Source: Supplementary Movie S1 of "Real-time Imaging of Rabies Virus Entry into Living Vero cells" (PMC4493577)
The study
The authors label a live attenuated rabies vaccine strain, SRV9, with a fluorescent dye and follow single virus particles on and in living Vero cells (a cultured cell line) by confocal microscopy, to study how the virus interacts with its host cell.

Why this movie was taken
It belongs to the part on the earliest contact between virus and cell, looking at particles and filopodia, the thin actin-rich protrusions of the cell surface. Cells are untreated with drugs. Green is DiO, a lipophilic dye that stains the cell membrane, including filopodia, and also cellular vesicles nonspecifically. Red is Cy5 attached to SRV9; red over green looks yellow or orange. Virus was added and imaging began immediately. Single panel, a cropped view of a cell edge with protrusions; 8 frames, 13.4 s apart, about 94 s in all. No clock or scale bar is visible in the frames supplied.

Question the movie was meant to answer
Where are the virus particles relative to the protrusions and the cell body, and do the positions of particles or the shapes of protrusions change over time?

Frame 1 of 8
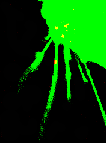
A Vero cell extends several filopodia from its edge into the medium where SRV9 has just been added. Filopodia are membrane sleeves around parallel actin bundles that grow by polymerisation near the tip, while retrograde flow carries actin back toward the cell. Rabies virus is an enveloped, bullet-shaped particle whose surface glycoprotein G binds host attachment factors; in other work it enters largely by clathrin-mediated endocytosis, then fuses in acidic endosomes. For several other viruses, particles bound to filopodia "surf" toward the cell body by coupling to that actin flow. The movie can test whether SRV9 does something similar or simply stays put, and whether the filopodia themselves extend, retract or bend.

At this moment, one distinct Cy5 signal lies on a long filopodium, in the part nearer the cell body and slightly overhanging one side of the DiO-stained shaft, as expected for a particle bound to the outer membrane. Several more Cy5 spots overlap the cell body behind the filopodial bases. They could be on the surface or already inside, and the saturated DiO signal cannot separate these. Larger spots may be aggregates. Whether any particle arrived by way of a filopodium or landed directly cannot be known from one frame.

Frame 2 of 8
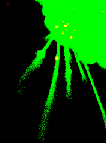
The SRV9 particle on the long filopodium has moved about one shaft width closer to the cell body in 13 s. It stays against the same flank of the shaft and follows it sideways as the filopodium's proximal part swings slightly, so the virus is probably attached to the membrane rather than drifting in the medium. The distance to the filopodial base has shortened, while the long filopodium's faint distal end reaches about as far as before, so wholesale retraction does not readily explain the step. Receptors bound by G could be coupled to retrograde actin flow, but membrane diffusion or a small local shift of the cell edge could also contribute, and one step cannot decide between them.

Over the cell body, two Cy5 signals near the filopodial bases also appear displaced inward, if they are the same particles, while those farther in changed little. The movement may therefore involve the cell cortex too; uptake is not shown.

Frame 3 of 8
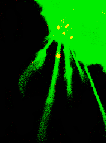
The SRV9 particle takes a second step toward the cell body, somewhat shorter than the first at roughly two-thirds of a shaft width, while the long filopodium's distal end stays about as far out. Two successive steps in the same direction favour directed transport, such as receptor-bound virus coupled to retrograde actin flow, over random membrane diffusion, though two steps are still few. The virus clusters over the cell body mostly shift sideways together with the filopodial base, with almost no inward movement. The cortex may therefore account for the particle's sideways displacement, but less readily for its inward step, and the earlier suggestion of inward cortical movement gains no support here.

The Cy5 signal now straddles the shaft instead of hugging one flank. The particle may have moved around the membrane, or the filopodium may have twisted; this does not show uptake. The neighbouring club-shaped filopodium curves more at its distal end, consistent with bending, while the others keep roughly their length.

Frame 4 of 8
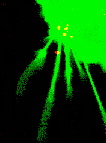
The SRV9 particle moves toward the cell body for a third consecutive interval, again by roughly two-thirds of a shaft width, while the filopodial base and the long filopodium's distal end stay nearly in place. A persistent, similar-sized step strengthens the case for transport along the filopodium, probably by coupling of virus-bound receptors to retrograde actin flow. If the shaft looks a few tenths of a micrometre wide, the speed would be some tens of nanometres per second, plausible for such flow, but without a scale bar this is a guess. Biased diffusion is not excluded.

About half of the Cy5 signal now projects beyond the DiO-stained flank, so the virus is probably still outside the membrane; its straddling of the shaft was temporary. The clusters over the cell body change outline but barely move, giving no sign of cortical pulling. The club-shaped filopodium's distal part swings outward and its hook partly straightens, so it flexes independently of its neighbours.

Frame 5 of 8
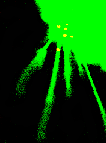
The SRV9 particle advances toward the cell body for a fourth consecutive interval, again by about two-thirds of a shaft width, and now lies close to the filopodial base. The base and faint distal end of the long filopodium barely move lengthwise, so the virus is still travelling along the shaft rather than being carried in by its shortening. Steady steps in one direction fit virus-bound receptors coupled to retrograde actin flow better than free diffusion, although actin itself is not labelled here.

Most of the Cy5 signal now overlaps DiO, with only a thin rim outside. The proximal shaft has swung toward the particle's side, so bending or movement around the membrane can explain this overlap, as in frame 3; it is not evidence of uptake. The clusters over the cell body make small shifts in differing directions, which argues against the cortex drawing everything inward. The other filopodia change little.

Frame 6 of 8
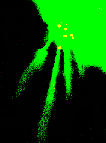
The SRV9 particle reaches the junction between the long filopodium and the cell body. Its fifth inward step is shorter, about half a shaft width, and the filopodium still reaches as far out. The cell edge has also filled in slightly beside the base, so part of this arrival is the cell margin meeting the particle. The virus now lies toward the opposite flank, having crossed the shaft or been carried round by twisting. Overlap with DiO here still does not show uptake.

The thin, straight filopodium farther along the edge is gone after 13 s. Losing such a long protrusion in one interval would require very fast retraction, so it more likely swung or lifted out of the confocal plane, though collapse cannot be excluded.

Two tiny Cy5 spots appear midway along the long filopodium, one where a faint speck lay before. They may be newly bound or newly in-focus virus, but scattered background specks make this tentative.

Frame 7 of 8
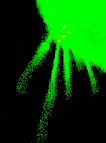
The SRV9 particle passes the filopodial base and now overlaps the cell margin. If it is the same particle, this sixth inward step is its largest, over one and a half shaft widths and about twice the earlier ones. The scene also changes most in this interval, so a focus change or an uneven interval could contribute. The long filopodium still extends to the edge of the view, which again fits virus moving along it, probably with retrograde actin flow. Overlap with DiO does not show uptake.

Where the thin, straight filopodium was, only a broader, blurred protrusion returns, less than half as long as before. It may be the proximal part coming back into focus, a genuine retraction, or a new protrusion. The short one beside it has almost merged with the margin, and the club-shaped filopodium loses its swelling and straightens, by bending, tilting or membrane redistribution.

Two of the four main virus clusters are missing from their places and the rest look smaller. Defocus or movement could explain this, so it is not evidence of entry. One tiny Cy5 spot stays midway along the long filopodium and is not yet moving inward.

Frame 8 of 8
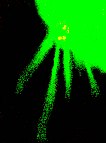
The SRV9 particle has now moved from the filopodium onto the cell-body region. It advances about two-thirds of a shaft width farther inward and ends beside a virus cluster, almost touching it. That cluster shifts slightly outward, so the cortex is not simply carrying everything inward. The cell margin fills in a little between the filopodial bases, which adds to the particle's apparent depth, but the long filopodium still reaches to the edge of the view.

Over about 94 s, seven inward steps without a reversal fit surfing on retrograde actin flow better than free diffusion. Actin and receptors were not imaged, so this mechanism remains an inference. Meeting a cluster at the filopodial base could mean that virus gathers there before endocytosis, but uptake is not shown.

Faint Cy5 specks now appear across cell and filopodia, so larger clusters probably reflect signal or focus rather than new virus. Even so, the two clusters missing since the last frame have not returned to their places. The tiny midshaft spots are no longer distinguishable from the specks, weakening their reading as virus. The straight filopodium remains a short, blurred stub and its short neighbour stays almost merged with the margin, so these two have lost visible length, by retraction or defocus.

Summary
SRV9 appears to use a Vero cell filopodium as a route to the cell body. At 0 s, one particle sits on the long filopodium's membrane, probably held by receptors bound to its glycoprotein G. It moves inward in every 13.4 s interval, reaches the base at about 67 s, overlaps the cell margin at about 80 s and lies beside a virus cluster near the base at about 94 s. It covers roughly six shaft widths in all, with the largest step between frames 6 and 7. The filopodium bends but its DiO signal reaches the edge of the view throughout, and the point where the shaft dims shows no matching inward shift, so the virus moves along the shaft rather than being reeled in. Surfing, with receptors coupled to retrograde actin flow, is the best explanation, but actin and receptors were not imaged. It would not be automatic: in HeLa cells papillomavirus particles surfed at the speed of actin flow, while vesicular stomatitis virus, a relative of rabies virus, only diffused (PMC2518865). If SRV9 surfs here, tip polymerisation probably balances the flow, although the tip lies at or beyond the edge of the view. The cell margin beside the base also fills in by one to two shaft widths, which deepens the particle's final position relative to the margin but does not produce its travel. Virus clusters over the cell body shift without a shared inward drift. Neither uptake nor fusion is shown.

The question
The movie answers the question partly. It clearly shows one particle on a filopodium (frames 1 to 5), at its base (frame 6) and over the cell body (frames 7 and 8, assuming it is the same particle). Other clusters overlap the cell body throughout; most move little, but two are missing from their places from frame 7 on. Protrusions also change. The club-shaped one straightens in frame 7. The thin straight one disappears in frame 6 and only a blurred stub, less than half its earlier visible length, is present in frames 7 and 8. The short one shrinks gradually and has almost merged with the margin by frame 7. Retraction and defocus cannot be separated for these two. Saturated DiO and a single plane cannot distinguish surface from internal virus.

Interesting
First, virus clusters concentrate near the filopodial bases from frame 1, while the rest of the visible cell body has few. Filopodia may deliver virus to a local entry zone, but this could simply be the part in focus. I am moderately sure of the pattern and unsure of the cause. Z-stacks, labelled clathrin and quenching of external dye would test it.

Second, the club-shaped filopodium's swelling broadens by about half (frames 1 to 6), mostly while its outer end stays put, and then vanishes in frame 7 as the protrusion becomes more even with a thicker proximal shaft. Membrane or cytoplasm may accumulate there and then move inward, though tilting or focus is possible. My confidence is low; fast volumetric imaging with membrane and actin labels would help.

Third, the particle shifts between flanks of its shaft (frames 1, 3, 5 and 6), so the filopodium may rotate or the virus may diffuse around the membrane. My confidence is low to moderate, since bending contributes. Several inert beads tracked in 3D on one filopodium would rotate together if the shaft twists.

